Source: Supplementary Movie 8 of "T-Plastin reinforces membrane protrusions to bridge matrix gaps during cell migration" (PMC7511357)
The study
The authors use human umbilical vein endothelial cells (HUVEC, hTERT-immortalized) to study the actin-bundling protein T-Plastin. They test what it does at the cell edge and when cells meet micron-scale gaps in the extracellular matrix, and how this relates to membrane tension, adhesion and myosin.

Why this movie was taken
It accompanies experiments that alter the forces between the plasma membrane and the underlying actin network by changing osmolarity. HUVEC expressing T-Plastin-mRuby3 are sparsely plated on continuous collagen, not on gapped patterns. Single grayscale panel; brightness reports T-Plastin-mRuby3. After about 1 min, an equal volume of deionized water is added to the imaging medium to make it hypoosmotic; the caption says this is marked "+ddH2O". Frames are 5 s apart; the printed clock runs from 0 to about 24 min 56 s. Scale bar 10 µm. No knockout or siRNA is mentioned for these cells. The microscope is not stated for this movie; the general methods suggest a spinning-disc confocal.

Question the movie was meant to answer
Do the cell edge and the distribution of T-Plastin change after the medium is made hypoosmotic, and if so how, where and when?

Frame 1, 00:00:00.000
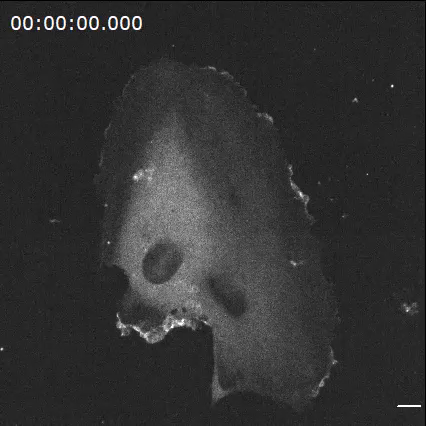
These endothelial cells crawl by polymerizing branched actin against the plasma membrane, while membrane tension, adhesion to collagen and myosin contraction resist or pull back the edge. T-Plastin crosslinks actin filaments into bundles and probably stiffens the protruding network so that it can bear membrane load. Halving the medium's osmolarity will draw water into the cell, which should raise membrane tension, at least until membrane reserves unfold and the cell regulates its volume. The test is whether the edge and T-Plastin respond.

Before dilution, most T-Plastin-mRuby3 looks diffuse in the cytoplasm, brightest in the presumably thicker region around one sharply bounded, rounder nucleus and largely excluded from it. A second, elongated dark body lies nearby in dimmer cytoplasm. It carries only about half the nucleus's signal and has a softer border, so it could be another nucleus out of focus or a pocket of medium folded into or under the cell. One large spread cell is therefore the simplest reading, although two overlapping cells are not excluded. T-Plastin is concentrated only in separate stretches of the margin: most strongly in an irregular, probably ruffling edge near the rounder nucleus, and more thinly along parts of the outer margin. Between these stretches the edge carries little T-Plastin, and the smooth concave margins ending in a pointed corner look like contractile, non-protruding edges held at adhesions. So protrusive activity is probably local and patchy at baseline, though one frame cannot show which stretches are advancing.

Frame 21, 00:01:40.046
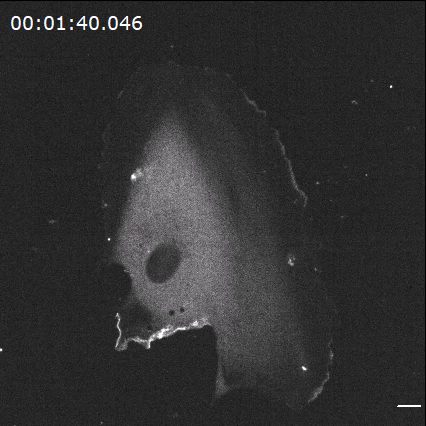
Within about 20-35 seconds of dilution, the cell stops ruffling irregularly and T-Plastin tightens into thinner, more continuous lines along the edge. During the first minute, the margin below the nucleus threw out and withdrew T-Plastin-rich lobes, confirming active ruffling. After water arrives near 1:05, these folds smooth out, leaving a sharp band; along the outer flank, patchy T-Plastin nearly disappears by about 1:20 and then returns as a narrow line. Water entry probably raises membrane tension, flattening folds; in neutrophils a strong hypo-osmotic shock does raise it and abolishes polarity [PMC4900667]. The edge has not clearly advanced beyond its earlier excursions, so reorganization precedes any sustained spreading.

Diffuse T-Plastin falls by roughly 15-25% around the nucleus and 25-45% in the outer lamella within half a minute, having been steady before. Specks on the collagen stay about as bright, so this is unlikely to be a lasting focus change; dilution and thickening of the swelling cell body fit better. The elongated dark body narrows to a slit at the moment of dilution and fills in by about 1:25, more like a pocket closing as the cell swells than a nucleus, although a nucleus pushed out of the section remains possible. At 1:40 itself the optical section shifts briefly, so the sharper nucleus and the extra-dim lamella in this frame are not biological.

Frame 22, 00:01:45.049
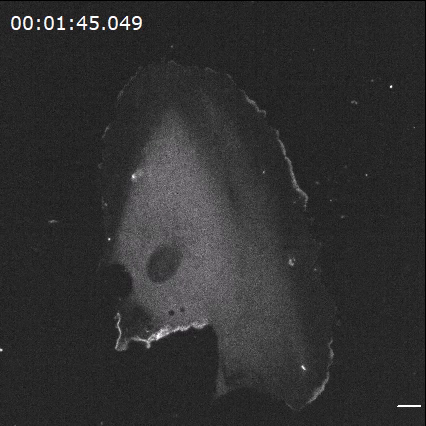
T-Plastin is now building up along more of the free margin. On the outer flank its edge enrichment is nearly half as high again as at 1:35, extending a rise that began around 1:25, and the band at the lower outer corner is also thicker. Short stretches show along the rounded far end, where the edge was barely visible 5 seconds ago. Actin assembly and T-Plastin binding at a newly loaded membrane could explain this, and a fold lying down into the section could add to it. Part of the jump since 1:40 is optical: for that single frame the nucleus sharpened while the lamella and specks on the collagen dimmed, and the section has now returned. The gain over 1:35, before that excursion, is therefore better evidence for accumulation than the 5-second change itself.

The cell outline has hardly moved, with shifts of about a micron or less. The strongly labelled edge below the nucleus keeps its shape, and the concave margins hold at their anchored corners. About 40 seconds after dilution, then, there is still no clear spreading; T-Plastin gathers at the edge before the edge advances.

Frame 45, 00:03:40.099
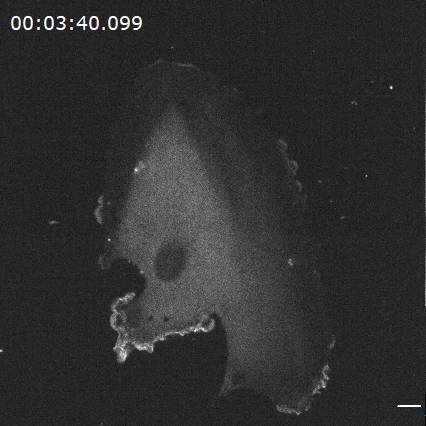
T-Plastin on the upper outer flank first gathers strongly and then disperses: from about 1:55 to 2:35 it forms a continuous band roughly five times its level at 1:20 and about twice its level before dilution, then falls back by 3:40 as the line crumples with little net advance. A transient burst of actin assembly at the loaded membrane could produce this, though a flattened, bundled edge would also look brighter. Below the nucleus the smooth edge is short-lived: by about 2:25-2:40 that lamella is ruffling again, and T-Plastin there spreads from a line into folded, looping bands. It also extends about 5 µm outward at its corner and sends an arm up beside the neighbouring concave gap. Smaller ruffles appear on the inner flank and around the lower outer corner. So the response is local remodelling rather than uniform spreading.

Membrane unfolding and volume regulation have probably begun to relieve tension, letting actin-driven protrusions lift and fold; resumed baseline ruffling is also possible. Overlapping folds also brighten the edge.

Meanwhile the concave margins draw inward by roughly 4-5 µm and the nucleus shifts slightly the same way, consistent with myosin contraction, though myosin is not labelled.

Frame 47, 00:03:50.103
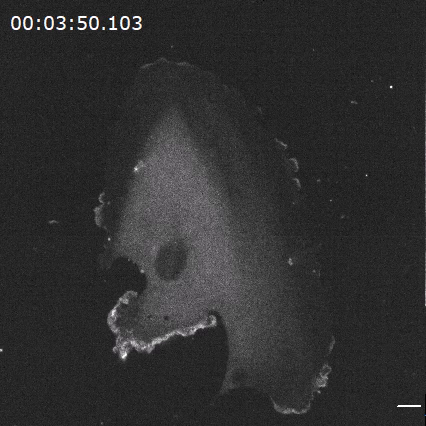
The lamella below the rounder nucleus keeps ruffling, and parts of it now open outward. Its flank beside the small concave gap bulges by about 1-1.5 µm in 10 seconds, while the folded T-Plastin bands along its lower margin merge into a straighter ribbon. The spike at its corner draws back slightly, so there is no coordinated advance. At this speed, upright folds probably unrolled onto the substrate alongside new actin assembly. T-Plastin stays with the remodelling edge, consistent with binding its actin network, but flattening could redistribute it in the image without new recruitment.

The lower outer corner behaves similarly: its bottom edge smooths into a line while the neighbouring flank stays folded. T-Plastin also appears more continuous around the far rounded end, but it dimmed there as the nucleus and vacuole-like spots sharpened, then returned as those spots faded, so much of this change is probably focal. The concave margins hardly move, suggesting adhesion and contractile tension stay balanced there over this interval.

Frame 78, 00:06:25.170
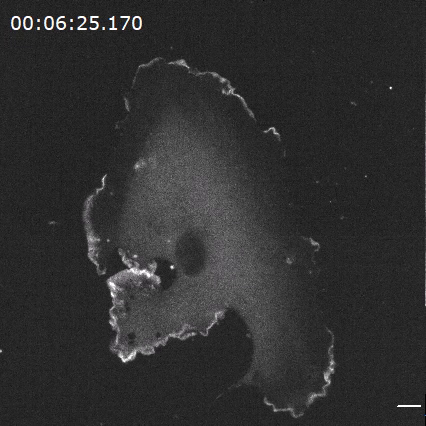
The cell now shifts from mostly folding its edges to sustained protrusion in several places, while adhesion gives way elsewhere. From about 5:10, the lamella below the nucleus pushes into the small concave gap, advancing about 8 µm in 75 seconds. A T-Plastin band several microns deep fills its front, as expected if T-Plastin crosslinks a newly assembled lamellipodial network. The opposing margin also ruffles, and the two edges meet by about 6:00-6:25, enclosing a small opening. T-Plastin is brightest there, though overlap could contribute and fusion cannot be judged. Behind its ruffles, the same lamella gains a new dark vacuole from about 4:25, probably fluid trapped by closing folds or a by-product of water entry.

The neighbouring outer flank spreads outward by about 4-5 µm and lengthens along the margin. T-Plastin also forms a longer line around the far end, with little advance; specks on the collagen keep nearly the same brightness, so focus is an unlikely cause and local edge assembly more likely.

Meanwhile, the large concave margin retreats about 10 µm, leaving a thin tail at its former corner, and the nucleus shifts the same way. Adhesion there has probably yielded to myosin-driven contraction. Some tension recovery may permit this protrusion, but ordinary migration could also explain it.

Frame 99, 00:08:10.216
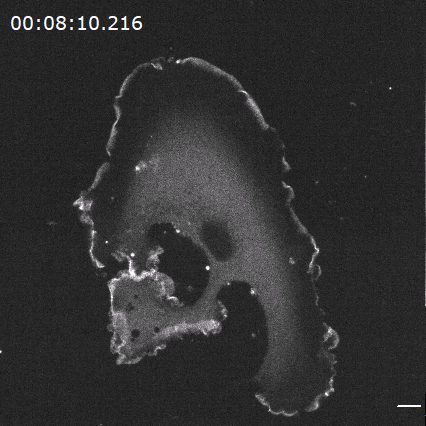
The cell now polarizes more clearly: the far rounded end and its flanks protrude while the centre tears open and the opposite side retracts. T-Plastin lines nearly the whole outer margin by 8:10, filling in mostly after 7:20. Both shoulders of the far end advance about 5 µm behind a smooth band, although much of the right flank gains T-Plastin with little advance. The ring is already present in the preceding frames and specks on the collagen stay visible, so focus is a weak explanation; T-Plastin probably joins newly assembled lamellipodial actin.

Rather than closing, the small opening widens to roughly 25 by 35 µm. Its smooth nuclear-side rim carries little T-Plastin, while the nucleus shifts about 12 µm, the lower concave margin retreats about 11 µm and its tail disappears. Myosin-driven contraction pulling on weakened adhesions could explain this, stretching the cytoplasm between into a narrow bridge. The T-Plastin-rich contact holds.

The corner lamella now holds several dark vacuoles, the largest near 4 µm, where there were two small ones at the start. In about the last 10-15 seconds its lower edge folds back, leaving a broad T-Plastin band behind the margin that a brief focus shift at 8:10 makes look brighter. These divergent behaviours favour local control over a uniform osmotic response.

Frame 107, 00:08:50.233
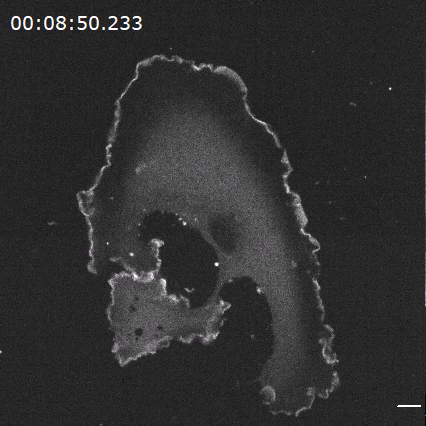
The cell stays polarized, but its edges now cycle between extension and withdrawal within tens of seconds. The broad T-Plastin band on the corner lamella unrolls by 8:25 into a thin line about 3 µm further out, supporting a transient fold; its end beside the large concave gap then folds again by 8:45. Because T-Plastin's width and brightness follow this folding, they partly reflect edge geometry, not recruitment alone.

The far end's earlier advance partly reverses: both shoulders draw back locally by about 3-4 µm, while the tip between them gains T-Plastin and extends slightly. Midway along the right flank, the edge instead advances about 4 µm, with a deeper T-Plastin band, consistent with new lamellipodial actin.

The central opening keeps widening, the nucleus moves about 4 µm away, and the cytoplasmic bridge thins to roughly half its width without breaking. Continued contraction against the lamella's remaining anchorage probably stretches it, although myosin and adhesions are unlabelled.

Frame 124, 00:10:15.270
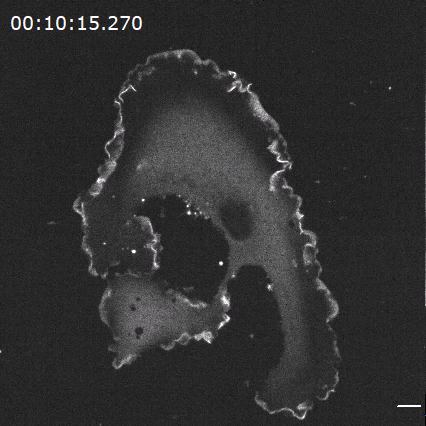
The cell keeps pushing its outer margin outward while the opposite margins give way, and many smooth advances end in folding. Both shoulders of the far end and the lower right flank move out by about 3-6 µm. T-Plastin then shifts from smooth arcs to deep, crumpled bands, most obviously by 10:00-10:15, so its sites track repeated lamellipodial assembly and folding rather than one lasting osmotic change.

In the opening, the outer flank's lobe extends about 10 µm along the rim. Its free edge buckles into a broad T-Plastin band around 9:30, opens again by 10:00, then crumples. Meanwhile the line at its contact with the vacuole-containing region fades although the two still abut, suggesting that edge actin disassembles once protrusion is blocked, though focus could contribute.

The nuclear-side rim recedes by about 4-7 µm, leaving bright puncta and a thin strand, probably retraction remnants. The nucleus moves about 7 µm the same way. The stretched bridge still holds, so anchorage probably persists beyond it.

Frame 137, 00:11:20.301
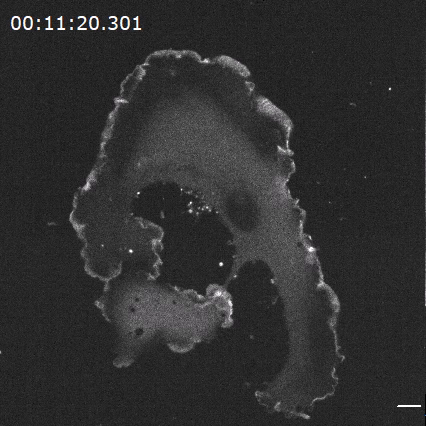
The far end now unrolls its folds into new spreading: by 10:50 the crumpled bands on both shoulders open into smoother arcs. The right shoulder holds a T-Plastin band several microns deep while advancing about 5-6 µm, so sustained lamellipodial assembly is more likely there than folding alone. A T-Plastin ridge left behind that front fades by about 11:00, as a flattening or disassembling fold would. The tip instead folds back about 10:50 and re-extends, and the left shoulder crumples again after gaining about 4 µm, so extension and folding still alternate out of phase.

Beside the opening, the nuclear-side rim recedes about 5 µm and the nucleus moves about 4 µm the same way. The puncta and strand stay put, which strengthens their reading as retraction remnants. The bridge thins to a thread without visibly breaking, while the corner lamella rounds into a T-Plastin-rich cap. Traction has probably concentrated on this thread, although reduced pulling at the cap could also let it protrude; forces are not measured.

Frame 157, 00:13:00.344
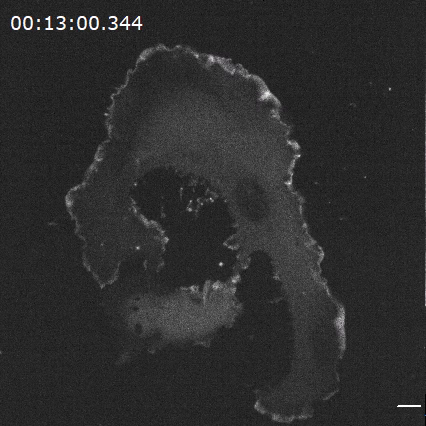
The far end goes through another protrusion cycle, and this one leaves a net gain. The right shoulder's T-Plastin-rich bands crumple and draw back between 11:35 and 12:10, then a new lobe pushes out. At 12:25 a curved T-Plastin ridge lies behind its front, fading as the edge fills the notch between the two earlier bulges by roughly 6-8 µm. T-Plastin probably moves from dismantled folds into newly assembled actin, although flattening also thins the signal.

The nuclear-side rim recedes another 6-7 µm, exposing more strands and puncta, and the nucleus shifts about 6 µm the same way. Instead of breaking, the bridge widens and sprouts small T-Plastin-edged lobes from about 12:25, so protrusion can resume even on stretched cytoplasm. The vacuole-containing region shifts toward it, probably pulled along, while its far side withdraws several microns and its body rounds up. Its T-Plastin-lined contact with the outer flank is lost between about 12:20 and 12:45, leaving a dim gap, so the two have probably come apart, although a very thin lamella could still join them. The dimming at 13:00 affects the whole cell in a single frame and says nothing about that contact.

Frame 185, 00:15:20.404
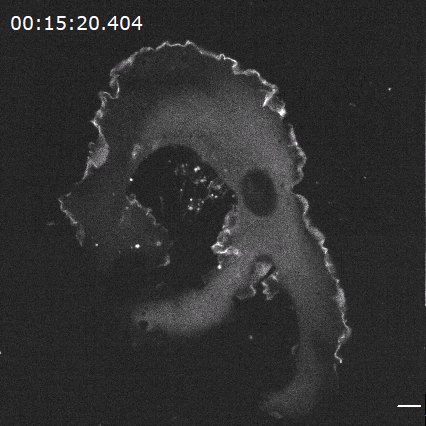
The stretched bridge recovers, and the cell appears to reel its trailing part back in. From about 14:10, T-Plastin-rich lobes sprout at both ends of the bridge, and by 14:55 a broad sheet with a T-Plastin front fills it. Those lobes then fold, leaving thick cytoplasm where there was a narrow neck. The vacuole-containing region meanwhile elongates toward the nucleus and its trailing tail fades away. Its far adhesions have probably yielded, relaxing the bridge so that lamellipodial actin can grow there, while contraction draws cytoplasm along it.

Lobes on either side of the neighbouring cleft grow toward each other and nearly close its top, leaving a slit. The nuclear-side rim recedes about 9 µm, exposing more remnants, and the left shoulder gains about 3-5 µm while continuing to fold.

The lower outer corner stops behaving as a front: from about 13:40 its T-Plastin line breaks into short pieces, and by 15:15 it is nearly gone while the lower end narrows toward a tail. This precedes the brief focus shift at 15:20 that sharpens the nucleus, so local disassembly of edge actin, or lifting of that edge, is more likely than focus.

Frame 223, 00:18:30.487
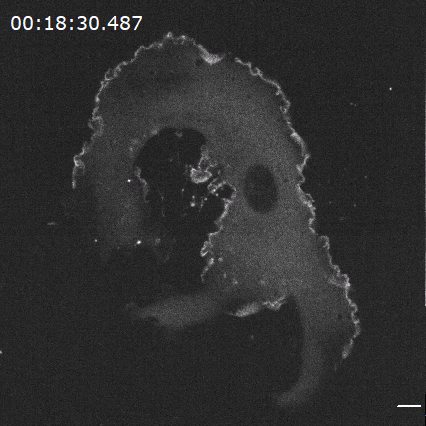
The cell now rebuilds its centre into a broad protruding sheet while its three arms thin. By 16:25 the slit-like cleft has filled, and a continuous T-Plastin-rich front joins the bridge to the lower flank. That front then alternates between folds and lines with little further advance. The sheet's other margin gains up to about 6 µm into the opening, and the lower right flank gains about 4-5 µm. Cytoplasm probably drains in from the vacuole-containing arm and the lower tail, which narrow. The arm dims from its far end but its faint tip stays in place, suggesting residual anchorage, whereas the tail's tip draws in about 5 µm.

The nucleus is almost stationary, so opposing pulls may now balance. The opening's top rim still recedes about 8 µm, but a ruffle-like T-Plastin lobe grows among the remnants from 16:25, so the retracting margin is probably starting to protrude again.

Conversely, the outer flank's free end withdraws about 10 µm after 17:00 and loses its T-Plastin edge; with the nucleus still sharp, local disassembly is plausible, though that end could have lifted out of focus.

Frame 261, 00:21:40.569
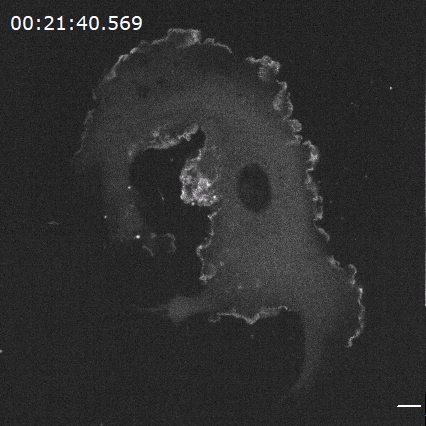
The cell now reverses direction at the central opening: margins that had receded for minutes protrude again. Beside the nucleus, the T-Plastin lobe grows in folding bursts into a crumpled mass about 15 by 25 µm, covering most nearby remnants and filling the rim's notch. The remnants probably retain adhesions that help the membrane re-spread. T-Plastin likely bundles the lobe's new actin, although stacked folds exaggerate its brightness. Along the top rim, separate lobes enlarge and, after 21:10, join into a T-Plastin-rich sheet roughly 8 µm further into the opening. The nucleus drifts about 2-3 µm back the same way, so the force balance may have shifted.

Meanwhile the vacuole-containing arm rounds up, withdrawing its thick end by roughly 10 µm but leaving a thin thread; the lower tail shortens by about 6 µm and thins. Their anchorage is probably yielding. The outer flank's arm also narrows, yet small T-Plastin-edged lobes sprout at its end. With the right flank still folding as it gains a few microns, local cycling at about 20 minutes looks more like ordinary migration than acute swelling.

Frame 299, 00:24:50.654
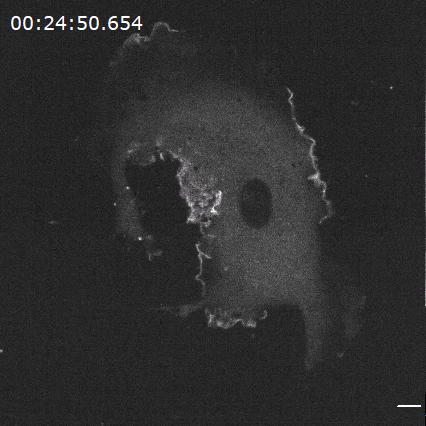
The cell now seals the central opening's upper notch while its trailing parts collapse inward. The top-rim sheet and the nuclear-side lobe grow toward each other, and by about 24:00 a continuous, folded T-Plastin-rich front spans the notch between them, as expected for lamellipodial re-spreading; overlap or sealing cannot be distinguished. The lower front advances about 4-5 µm, and right-flank lobes unfold into a line a few microns further out.

Meanwhile the vacuole-containing arm's swollen end is drawn in, the lower tail shortens about 9 µm, and the nucleus drifts about 6 µm away from the far end. Contraction over weakening anchorage probably explains this.

T-Plastin fades along the far end and the lower right flank after about 23:15, with the lamella there dimming too, while the central cytoplasm and specks on the collagen hold their brightness. A general rise of the focal plane is therefore unlikely. These former fronts are probably losing edge actin and thinning, or lifting off the collagen, as the nucleus moves away from the far end; one channel cannot separate these.

Overall, T-Plastin's early tightening was brief. Later local cycling alone need not be osmotic, since a different, undiluted cell in the study also made and lost T-Plastin-rich lobes throughout a similar period.

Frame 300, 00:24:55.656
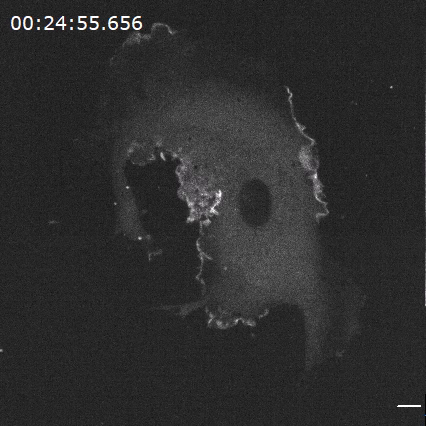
The right flank folds back on itself once more. Within 5 seconds, T-Plastin along its middle stretch changes from a narrow line into patches, the largest about 6 µm deep and 10 µm long, while the outer margin there hardly moves. Lamellipodial actin in other cells typically grows or flows by well under 1 µm in this time, so a thin ruffle has probably folded back over the cell, or dropped into focus. T-Plastin most likely travels with that existing actin rather than being newly recruited. Just below, the edge draws in by about 1-2 µm and sharpens.

Beside the nucleus, the crumpled lobe pushes out small rounded bulges of about 1-2 µm, and the lower front reshapes its folds without net advance. The nucleus and trailing arms barely move, so only the thin edge remodels at this pace. Almost 24 minutes after dilution, the cell still ruffles locally; the early smoothing has not persisted.

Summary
This endothelial cell moves by balancing actin-driven protrusion against membrane load, adhesion and contraction. T-Plastin, an actin bundler, marks where the edge network is being built or folded. At 0:00 it occupied separate stretches of margin. Within about 20-35 s of dilution at 1:05, ruffles flattened, T-Plastin tightened into thin lines and diffuse T-Plastin dimmed by about 15-45%, as swelling would predict, without spreading. A T-Plastin band then built up on the outer flank, peaking at 1:55-2:35 at about twice its starting level, and was gone by 3:40; ruffling resumed elsewhere by 2:25-2:40. Sustained protrusion began around 5:10, and T-Plastin lined nearly the whole outer margin by 8:10. From then on it alternated between smooth arcs and crumpled bands as parts of the edge advanced and folded out of phase. Opposite margins, poor in T-Plastin, retreated, widening a central opening and stretching a bridge nearly to a thread by 11:20. The bridge re-expanded from 12:25, the opening's margins protruded again after about 16:25, and trailing arms shrank to the end. Contraction and adhesion release probably drove the retraction, but neither was labelled.

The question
Yes, both edge and T-Plastin changed after dilution; cause is only partly answered. The closest response in time was smoothing by 1:25-1:40, followed by transient T-Plastin enrichment on the outer flank (1:25-3:40). One frame at 1:40 was briefly out of focus, but specks on the collagen otherwise stayed steady, so this response is not just optical. A slower change was larger: patchy T-Plastin at 0:00 and 3:50 became a nearly continuous, often deep outer band by 8:10, clear at 10:15 and kept along most of the margin for about 20 minutes. It formed mainly on protruding margins, while retracting concave edges stayed poor. Fading at the far end and lower right flank after 23:15 is probably local, because the specks did not fade with it. An undiluted cell in the study (Supplementary Movie 4) also made and lost T-Plastin-rich lobes for 25 minutes but kept them patchy. That makes cycling ordinary and the near-continuous band more notable, though it is one different cell, only partly in view. Without a matched control, tension readout or separate actin and membrane labels, osmolarity cannot be separated from migration, nor recruitment from folding.

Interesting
First, the bridge stopped thinning and sprouted T-Plastin-rich lobes from 12:25, spreading widely once the trailing region was drawn in (14:10-14:55). Tension may suppress protrusion until anchorage yields. The sequence is clear, the cause a guess. Cutting the bridge or trailing arm by laser, with traction imaging, would test it.

Second, the nuclear-side rim left puncta and strands, then re-spread over many of them after 16:25. Old adhesion sites may guide re-protrusion. I am moderately sure they are retraction remnants and unsure that they guide anything. Paxillin and membrane labels, with remnants ablated, would help.

Third, an elongated dark body, dimmer inside than the nucleus, narrowed to a slit as water arrived and had filled in by 1:25, never to return; only one nucleus is seen afterwards. It was probably a membrane pocket that closed as the cell swelled, and this is probably one cell. Later, from 4:25 to 7:45, dark vacuoles appeared in the corner lamella and the largest reached about 4 µm; water handling or fluid trapped by ruffles could make them. Confidence is moderate for one cell, low for the mechanisms. Z-stacks with DNA, membrane and fluid-phase labels would decide.

